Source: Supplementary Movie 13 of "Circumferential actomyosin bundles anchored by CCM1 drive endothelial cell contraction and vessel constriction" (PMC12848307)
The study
The authors film the intersegmental vessels (ISVs) of the trunk in living zebrafish embryos from 2 to 4 days post fertilisation (dpf). They sort the cortical actin of endothelial cells into circumferential, mesh and longitudinal organisations, and test what each does mechanically.

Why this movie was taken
It is one of a set of laser cuts made on the three actin organisations; this one is the circumferential class, in an arterial ISV at 2 dpf. Actin is shown in a single panel of inverted greyscale (darker means more signal). The reporter is most likely EGFP-UCHD, expressed in endothelial cells, though the ablation methods do not name the line. The red line in the first frame marks the cut site (drawn as a 0.3 × 6 µm box). A single 920 nm multiphoton pulse at 80% power was applied at the 5th of 50 frames, about 1 s in. Frames are about 0.26 s apart; the printed clock runs from 0 to 12.593 s. Scale bar 5 µm.

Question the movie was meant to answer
Does the cortical actin around the cut site change after ablation, and if so how and how fast?

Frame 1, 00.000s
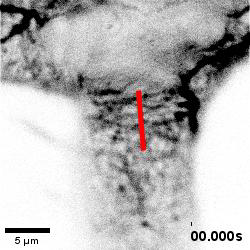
Endothelial cells form the wall of this arterial ISV, each a thin curved sheet around the lumen with an actin cortex beneath its membrane. The reporter, probably EGFP-UCHD, binds filamentous actin, so stronger signal means more F-actin. Near the ISV's junction with a wider vessel (perhaps the DLAV), the cortex is organised as roughly parallel bundles about 1 µm apart, running across the vessel axis like partial hoops. Further along the ISV the cortex is sparser, with puncta and one lengthwise strand, so the circumferential order is local. The very dense cable on one flank, continuing into the wider vessel, is probably junctional actin; several bundles reach toward it and may anchor there.

Blood pressure stretches the wall around its circumference, and hoop-like bundles are well placed to resist that, either passively or by myosin contraction. The planned cut lies along the vessel axis and crosses several bundles. If they carry tension, the severed ends should retract fast at first and then ever more slowly as drag absorbs the release, the way severed stress fibres do in cultured cells (PMC4559901); if slack, they should barely move. A pale strip alone could be bleaching, so the test is whether actin beside the cut moves away from it.

The cortex is still uncut: bundles can be followed up to both sides of the marked line, with no gap evident. Their tension cannot be read from a still image.

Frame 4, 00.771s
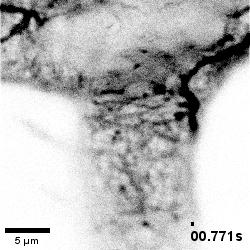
The circumferential bundles are still intact just before the pulse. With the marker gone, several can be followed straight across the planned cut, and over about 0.8 s they and the junctional cable shift by less than 0.1 µm. That near-stillness is the baseline against which any recoil must be judged, and it fits a cortex whose pull and load are balanced, though slack bundles could look equally still.

The one abrupt change lies at the mouth of the ISV, on the wider-vessel side of the bundles. Within a single frame interval, actin puncta, a micron-sized dense patch and a diffuse haze appear over several microns that looked nearly empty before. Building so much F-actin in about a quarter of a second is unlikely. The bundles beneath stay sharp and in place, which argues against the wall moving into focus. A reporter-expressing blood cell passing through the lumen is the likelier source, though from one frame this is a guess. An early laser effect seems less likely still, since the bundles at the cut site have not parted.

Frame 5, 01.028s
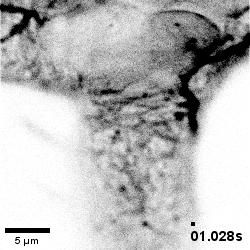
The endothelial cortex still holds together at about the moment of the pulse. The circumferential bundles can be followed across the vessel toward the junctional cable with no lasting gap or spreading ends, so any recoil has yet to show.

What moves is something in or over the lumen. The dense patch and haze have gone from the ISV mouth, and a rounded body about 8 µm wide, with a thin actin-rich rim and a dense patch, now bulges into the wider vessel beside the cable. If it is the same object, it travelled roughly 6 µm in 0.26 s, too fast for crawling or actin assembly but easy for flow. It is probably a reporter-expressing blood cell passing or tumbling through. A laser-induced bleb is less likely, as the patch appeared before the pulse and away from the cut, and the bundles beneath stayed sharp and in place throughout.

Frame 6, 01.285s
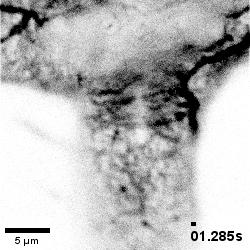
The circumferential bundles are now severed. Within one 0.26 s interval a pale strip about 1-2 µm wide opens along the vessel axis at the marked site, and bundles that crossed it end on either side. Its width alone does not prove recoil: in the paper's matching cuts of mesh and longitudinal actin, a strip about 1-1.2 µm wide also appears at once while the actin beside it stays put. Direct laser damage or bleaching probably makes most of this first gap.

The actin on either side has nevertheless begun to part, by about 0.1 µm on each flank. That is small and partly veiled, but it goes in opposite directions on the two sides, as expected if taut bundles have been released. The junctional cable has barely moved.

The rounded body has left the wider vessel, supporting a passing blood cell. New haze across the ISV mouth extends well beyond the cut and darkens the stumps; another cell crossing is the likely cause, so the darker stumps are not evidence of bunching actin.

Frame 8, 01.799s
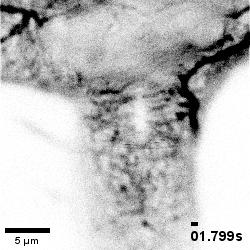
The severed cortex is recoiling. Over these 0.5 s the actin on both sides moves away from the cut, reaching about 0.25-0.3 µm on each flank, and the gap becomes a clean strip about 5 µm long and 1.5-2 µm wide at mid-length. The motion is outward on both sides, so it is neither vessel drift nor bleaching. It fits stored circumferential tension relaxing against drag and anchorage, whether that tension came from myosin or from pressure stretching the wall.

The fastest movement falls in the first two frames after the pulse, then slows. The junctional cable is displaced only about 0.1 µm, also away from the cut, so the release is strongest close to the gap. Part of the clearer outline is unmasking, because the haze over the ISV mouth fades over the same interval, consistent with another blood cell passing.

The stumps now show as fine bundles ending near the gap, some reaching toward the cable. No F-actin has visibly refilled the strip, and laser damage or bleaching probably still accounts for its original 1 µm or so.

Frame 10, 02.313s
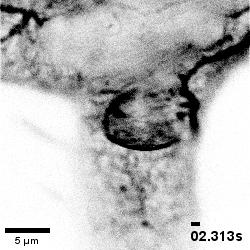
The recoil of the cut cortex has slowed sharply while what is probably another reporter-expressing blood cell passes over it. At 2.056 s the actin on each side lies about 0.3 µm from its starting place, hardly further than a frame earlier, and the strip is about 2 µm wide at mid-length with no F-actin filling it. A fast first step followed by slowing is what viscous drag on a taut network would give; whether creep continues cannot be judged over so few frames.

By 2.313 s a rounded body some 8-9 µm across, with a dense actin rim and an inner patch, fills much of the ISV mouth around the cut. It resembles the body seen in the wider vessel near the time of the pulse, which favours a blood cell in the lumen; its incomplete outline may reflect movement during the scan. A wound purse-string or resealing bleb would be unlikely to build such a rim in 0.26 s. The body now obscures the gap, so its brief darkening cannot be read as repair.

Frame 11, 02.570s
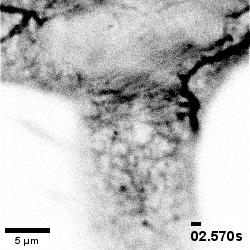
The cut cortex comes back into view still severed, as the rounded body leaves the ISV mouth within 0.26 s. Its dense rim and inner patch vanish together and leave no ring or scar on the wall. A purse-string or resealing bleb could not plausibly disassemble so completely in that time, which strengthens the reading of a blood cell carried by flow.

Beneath it, circumferential bundles still end on either side of a pale strip, about 1 µm wide near the ISV mouth and nearer 2 µm at a rounded clearing further along. That clearing may be the end of the cut, but smaller pale meshes lie beside it, so it could partly be normal cortical texture. The junctional cable, its side spurs and the puncta further along the ISV keep their positions. About 1.5 s after the pulse, the cortex shows neither further recoil nor clear F-actin refilling, and the passing cell has not visibly torn the gap wider.

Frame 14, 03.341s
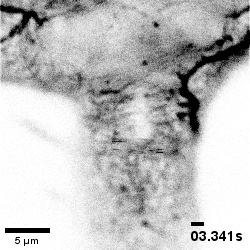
The severed circumferential cortex is still opening slowly about 2.3 s after the pulse. As the overlying haze clears between 2.570 and 3.084 s, the separate pale patches join into one strip about 6 µm long, matching the planned cut, so the rounded clearing is probably the far end of the cut. Unmasking explains the joining but not all of the width. The strip is now about 2.4 µm wide at mid-length, and the actin beside it lies about 0.35 µm outward on each side, slightly further than before. This slow phase fits a tense network relaxing against drag, with some loss of actin from the stumps also possible. The cable and spurs have moved away from the cut by only 0.1-0.2 µm.

The paper's matching cuts of mesh and longitudinal actin leave a strip that does not open up over this time, so bleaching alone is a poor explanation here.

Short, line-thin streaks cross the ISV at 2.827 s and again, just beyond the cut, at 3.341 s. They are probably blood-borne material smeared by line scanning, since actin bundles would not appear and vanish this quickly. Two new puncta in the wider vessel may also be passing particles. No F-actin bridge or dense rim has formed.

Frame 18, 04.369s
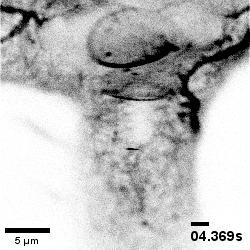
The severed cortex keeps opening about 3.3 s after the pulse, with no F-actin bridge and no dense rim around it. The pale strip is now about 3 µm wide through its middle, up from about 2.4 µm a second earlier. On the cable side the actin and the cable's spurs have each crept a further 0.1 µm away from the cut, while the opposite flank has held its earlier displacement. The edges retreat further than the actin a few microns away, so slow recoil is probably joined by loss of F-actin from the stumps.

Blood flow explains the brief structures over the cut. A thin line spans the strip at 3.855 s and has gone 0.26 s later, too quickly for an actin bridge to assemble and dissolve. At 4.112 s a curved rim appears further down the ISV; by 4.369 s a similar rim lies across its mouth. If it is the same cell, it travelled about 11 µm toward the wider vessel, consistent with arterial ISV flow. A separate rounded body with a dense rim now occupies the wider vessel. The loss of the two puncta there by 3.598 s supports passing particles.

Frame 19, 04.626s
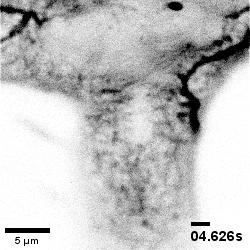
The cut cortex is seen clearly again about 3.6 s after the pulse, wider than in the last unobstructed views. The rounded body in the wider vessel and the curved rim over the ISV mouth both vanish within 0.26 s, as does the short streak at the far end of the cut. That fits blood cells and particles carried by flow, and the wall keeps no ring where they were.

The exposed pale strip runs about 6 µm, roughly the planned cut length, about 2 µm wide near the mouth and 3 µm further along. Bundles on the side away from the junctional cable stop at its edge. One short dense bundle there stays in place as the rim leaves, so what looked like that end of the rim was partly endothelial cortex. A faint oblique strand skirts the mouth end of the gap; it was there before the pulse and is probably an uncut bundle.

Actin beside the gap lies nearly 0.4 µm outward on each side, so the release has been held and not reversed, and no F-actin has refilled the gap. The cable itself has yielded by only about 0.15 µm.

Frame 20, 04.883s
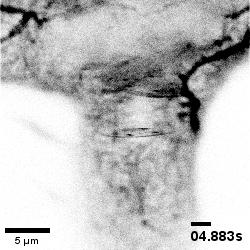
The endothelial cut stays open about 3.9 s after the pulse while blood-borne cells cross it. A thin, closed lens about 8 µm wide but only 1 µm deep appears over the far end of the gap, enclosing two dense puncta. Its width matches the earlier rounded bodies, so it is probably one cell carried rapidly against the slow scan direction and therefore recorded flattened. The streaks I called blood-borne material may likewise have been whole cells. An actin bridge or purse-string is unlikely to assemble in 0.26 s.

Dense oblique bands also appear across the ISV mouth and reach the junctional cable. They include the resident short bundle, but the rest is probably another passing cell, or wall briefly moving into focus, rather than new F-actin. Between these structures the strip remains pale, and the actin on either side stays displaced outward. Its broad look is in keeping with the slow opening so far, but the partly covered edges allow no fresh measurement.

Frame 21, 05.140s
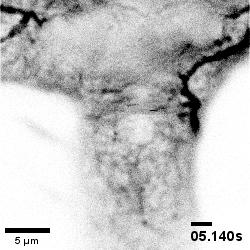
The endothelial cut is still open about 4.1 s after the pulse, and the actin that seemed to cross it has gone with the flow. The flattened lens vanishes within 0.26 s, exposing a pale, soft-edged clearing about 3 µm long and 3-4 µm wide at the far end of the gap. Most of the dense bands across the ISV mouth disappear too, leaving the short resident bundle. That supports a passing cell over new F-actin, although a brief wall shift could have contributed to the bands.

A grey veil with two short, thin streaks now covers the middle of the gap and ends abruptly at the clearing. It is probably the edge of another blood cell; actin repair would be unlikely to appear this suddenly.

The clearing is bounded, on the side away from the junctional cable, by a punctum that now sits about 0.2 µm further from the cut than before the pulse. It did not move within this interval, so the outward creep is too slow to see from one frame to the next, and no lasting F-actin bridge has formed.

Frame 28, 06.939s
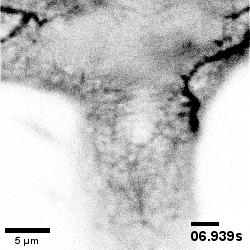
The cut cortex has opened further and is still unbridged about 5.9 s after the pulse. With no blood cell overlying it, the pale strip runs about 6 µm, roughly 2-2.5 µm wide near the ISV mouth and nearer 4 µm further along. The actin a few microns to either side has parted by about 1 µm in all, twice its separation half a second after the pulse. The gap edges have moved apart more than that, so loss or spreading of actin at the stumps probably adds to recoil. The spurs reached about 0.3 µm outward and have begun to drift back, so the cable side has nearly stopped yielding.

Probable blood cells pass in turn. At 6.168 s one rim lies below the cut and dense bands cross the mouth; 0.26 s later a flattened lens crosses the mouth and a rim lies in the wider vessel, as expected if both moved with flow. By 6.939 s all are gone.

The short resident bundle and puncta far from the cut have faded, while puncta in the wider vessel's wall have not. A slow focus shift away from this part of the ISV probably adds to bleaching, and it will soften the gap's edges too.

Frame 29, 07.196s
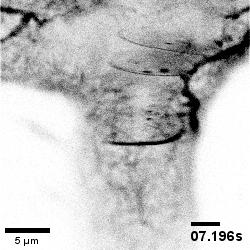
The cut cortex is again covered by what are probably several blood cells, and nothing here shows that it is healing. Within 0.26 s a dense curved rim about 8 µm wide crosses the ISV at the far end of the gap, while two much finer arcs, one with dense puncta beside it, lie in and near the mouth of the wider vessel. Three edges in sequence suggest a train of cells carried by flow. The finer arcs may belong to faster cells recorded flattened, and the thicker rim to a slower one. A purse-string should encircle the cut and build gradually, whereas this rim spans the vessel and appears at once.

Two new puncta and grey haze now lie over part of the clearing, so its narrower look cannot be taken as closure. A row of dense spots leads from a cable spur toward the gap; it could be a bundle stump or part of the passing cell. The pale strip persists near the mouth, and the cable has not moved.

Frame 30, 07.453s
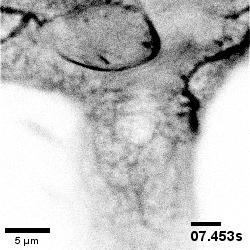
The cut cortex is re-exposed about 6.2 s after the pulse and is still open, because the probable blood cells covering it have moved on within 0.26 s. The dense rim, both fine arcs and the two puncta over the clearing all vanish. The row of spots leading from the cable spur goes too, so it probably belonged to a passing cell and was not a bundle stump.

The gap again measures about 2-2.5 µm near the ISV mouth and roughly 4 µm at its rounded far end, matching the last clear view. There is no measurable further widening or closure, and a very faint band between these regions is too weak to call a bridge. The short resident bundle and the cable remain in place.

A body about 11-12 by 8 µm, with an actin-rich rim thickest at one end and small internal patches, now occupies the wider vessel. It may be the cell just seen in the ISV, carried downstream, but its identity cannot be confirmed.

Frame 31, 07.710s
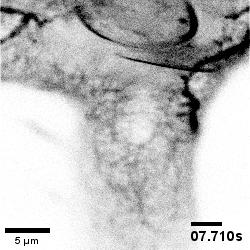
A probable blood cell is being carried along the wider vessel while the cut endothelial cortex stays open, about 6.5 s after the pulse. The large body keeps its thick actin-rich end and the dense patch beside it, and both move together about 5 µm in 0.26 s, roughly 19 µm/s. That speed fits transport by flow and is far too fast for crawling. With rim and patch shifting as a unit, this is one cell followed across two frames, which strengthens the blood-cell reading.

A fine arc about 11 µm long appears behind it, with haze on its wider-vessel side, and overlies the junctional cable. It is probably the edge of another passing cell, since an endothelial actin cable would be unlikely to assemble so quickly.

The gap still measures about 2-2.5 µm near the ISV mouth and 4 µm at its far end. The cable, spurs and short resident bundle hold position. The faint band across the gap is still too weak to count as repair.

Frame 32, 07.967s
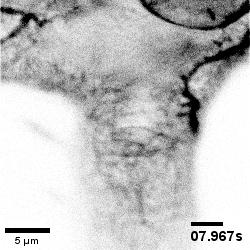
The cut endothelial cortex is still open about 6.8 s after the pulse, while another probable blood cell crosses its far end. A faint lens about 7-8 µm wide and 3 µm deep, with dense patches inside, appears there within 0.26 s and hides part of the rounded clearing. It resembles the flattened outlines that came and went earlier, so it is more likely a moving cell than F-actin closing the gap. The strip between the lens and the ISV mouth stays pale, and the cable and its spurs have not moved.

In the wider vessel, the large body advances about 7 µm as a whole, roughly 27 µm/s, faster than in the interval before. Flow driven by the heartbeat could change speed this much, though two intervals cannot show a pulse. The elongated inner patch now visible just inside the rim is probably the one seen at 7.453 s, not the rounded patch near the thick end, which would by now lie at the edge of view. The cell therefore seems to be carried along largely intact, perhaps turning or deforming a little; a second, similar cell cannot be excluded. The fine arc over the junctional cable has gone and the cable beneath is unchanged, which supports a passing cell edge.

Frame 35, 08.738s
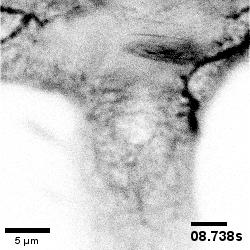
The cut endothelial cortex is still open about 7.6 s after the pulse, with a rounded F-actin-poor clearing about 4 µm across at its far end. The lens over that clearing had gone by 8.224 s and left no actin behind, so it was probably a passing cell and not repair.

Another probable blood cell then leaves the ISV. At 8.481 s, haze and a dense patch lie across the ISV mouth; 0.26 s later they have gone, and a dense lens about 9 µm wide but only 2-3 µm deep lies 4-5 µm further on, in the wider vessel. If they are one cell, that is roughly 15-20 µm/s with the flow.

The faint band between the mouth and the clearing keeps its place as these bodies come and go, so it probably belongs to the endothelial wall. It could be a thin surviving bundle or early F-actin repair; it is too weak to decide. The cable and its spurs have not shifted, so there is no sign of renewed recoil or contraction.

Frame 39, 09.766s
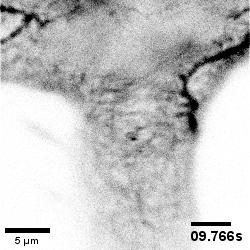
The cut endothelial cortex stays open until at least 9.509 s, about 8.4 s after the pulse, with a clearing still close to 4 µm across and no clear recoil or closure. The faint band between this clearing and the ISV mouth remains in line with a cable spur from frame to frame, so it belongs to the wall. It was not apparent in the first second after the cut, became distinct only around 7.5 s and has been steady since. It could be a thin bundle that survived at another depth and has drifted into focus, or a little F-actin recovering along an old bundle path; its steadiness over this interval shows no continuing repair.

At 9.766 s, a dense punctum with a short arm, grey haze and fine oblique bands appear over the clearing within 0.26 s. So sudden a change is more likely another blood cell crossing, or a brief focus shift, than repair. Actin assembly on the wall can be considered only if these structures stay in place.

In the wider vessel, the dense lens is gone by 8.995 s, and streaked haze strengthens briefly at 9.509 s, consistent with further cells in flow. The cable and spurs move by no more than about 0.1 µm.

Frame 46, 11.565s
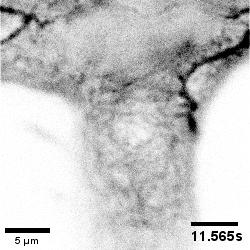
The cut cortex is still open about 10.4 s after the pulse, and nothing that crossed it has stayed. The punctum, its arm and the oblique bands over the clearing vanish by 10.023 s, so they were probably a passing blood cell and not new F-actin on the wall. The clearing beneath stays close to 4 µm across for the next 1.5 s, with no dense rim, so neither closure nor further recoil is measurable. The faint band between clearing and mouth keeps its position without strengthening.

An oblique strand at the mouth end of the gap, running from the short resident bundle toward the cable, is clear by 10.280 s and sharpens gradually over the following second. Part of it could be seen before the pulse, and it persists while cells come and go, which supports an uncut endothelial bundle. The wall of the wider vessel is sharper than early in the recording while more distant ISV puncta are fainter, so a slow focus shift is the likeliest reason for its better contrast, although modest F-actin gain is possible. It skirts the gap and does not bridge it.

Flow continues: thin lines span the ISV beyond the cut at 10.537 and 11.308 s, and a dense, streaked body crosses the wider vessel at 10.794 s, each gone by the next frame.

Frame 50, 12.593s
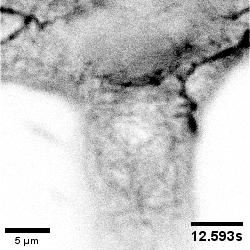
The severed circumferential cortex is still open when the recording ends, about 11.5 s after the pulse, with no actin rim or bridge that lasts. The clearing remains about 4 µm across, and the faint band is no stronger.

Probable blood cells keep passing. A dense patch and haze at the ISV mouth at 11.822 s are replaced 0.26 s later by a larger patch beside the cable, about 6-7 µm into the wider vessel. If this is one cell, it moves at roughly 25 µm/s. By 12.336 s it has gone, leaving the oblique strand unchanged, which again supports a resident bundle. The dense 7 µm edge in the last frame lies at the mouth, outside the clearing. It is probably another cell, though no later frame can test this.

The pulse therefore cut a strip within one frame, the actin on either side sprang outward over about half a second, and the gap then crept wider for several seconds before holding. The flanks end about 1.1-1.2 µm further apart than before the cut. Opposite movement of the two sides fits release of circumferential tension without rapid repair. Bleaching or actin damage made part of the strip, and actin loss from the stumps probably widened it, but neither would push the flanks apart. Myosin pull and pressure stretch cannot be told apart here.

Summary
Endothelial cells line this arterial ISV, and near its mouth their cortical F-actin forms parallel bundles across the vessel axis, some reaching a dense, probably junctional, cable. Such hoops are well placed to resist the circumferential stretch of blood pressure. The bundles held still until the pulse at about 1.03 s. By 1.285 s they were severed by a strip 1-2 µm wide, much of it probably direct laser damage or bleaching. Actin on both sides then moved away from the cut, about 0.25 µm per flank by 1.542 s and more slowly after that. The gap grew at mid-length from about 1.9 µm (1.799 s) to 3 µm (4.626 s) and nearly 4 µm (6-7 s), then changed little until 12.593 s. The cable yielded only about 0.15 µm and its spurs 0.3 µm before drifting back, so the response was local. No lasting F-actin bridge or rim formed. Probable blood cells crossed repeatedly, so flow continued, and their actin-rich outlines briefly mimicked repair.

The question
Yes, the cortex changes in three steps: severing within one 0.26 s frame, fast outward recoil over about 0.5 s, then slow opening over roughly five seconds to a plateau without visible repair. The flanks end 1.1-1.2 µm further apart than before. In the paper's matching cuts of mesh and longitudinal actin, a strip of about 1-1.2 µm appears at once but does not progressively widen, and neighbouring actin shifts by no more than about 0.15 µm. That comparison supports circumferential tension as the cause of the opening, since bleaching would not move actin apart, although it rests on one vessel of each kind. The gap edges retreat further than the actin a few microns away, so loss of F-actin from the stumps probably adds to the width. A slow focus shift, general fading and passing cells make the late widths less certain than the early ones. Whether the tension comes from myosin or from pressure stretching the wall is not shown.

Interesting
1. Circulating cells seem to carry the reporter, with actin-rich rims and dense patches (2.313, 7.710 s), one moving at about 19 and then 27 µm/s. They could be blood cells with leaky or inherited endothelial expression. I am fairly confident they are in flow, but unsure of their type. A red-cell or leukocyte reporter, or stopping the heart, would test this.

2. A faint band crosses the gap in line with a cable spur. It was not apparent just after the cut, became distinct around 7.5 s and then stayed steady. It may be a surviving bundle drifting into focus or weak early recovery of F-actin; confidence is low, because the wider vessel's wall sharpens while more distant ISV actin fades. Z-stacks before and after cutting, and imaging for minutes, would distinguish these.

3. The two sides recoil unevenly. The side away from the cable keeps its outward displacement and drifts further, while the cable side reaches about 0.5 µm and partly returns. Junctions or matrix adhesion at the cable may limit its travel, or the vessel may shift slightly as a whole late on; confidence in the early symmetric recoil is high, in the late asymmetry low. Marking VE-cadherin, cutting at different distances from the cable, and inhibiting myosin, with low-power bleaching controls, would help.

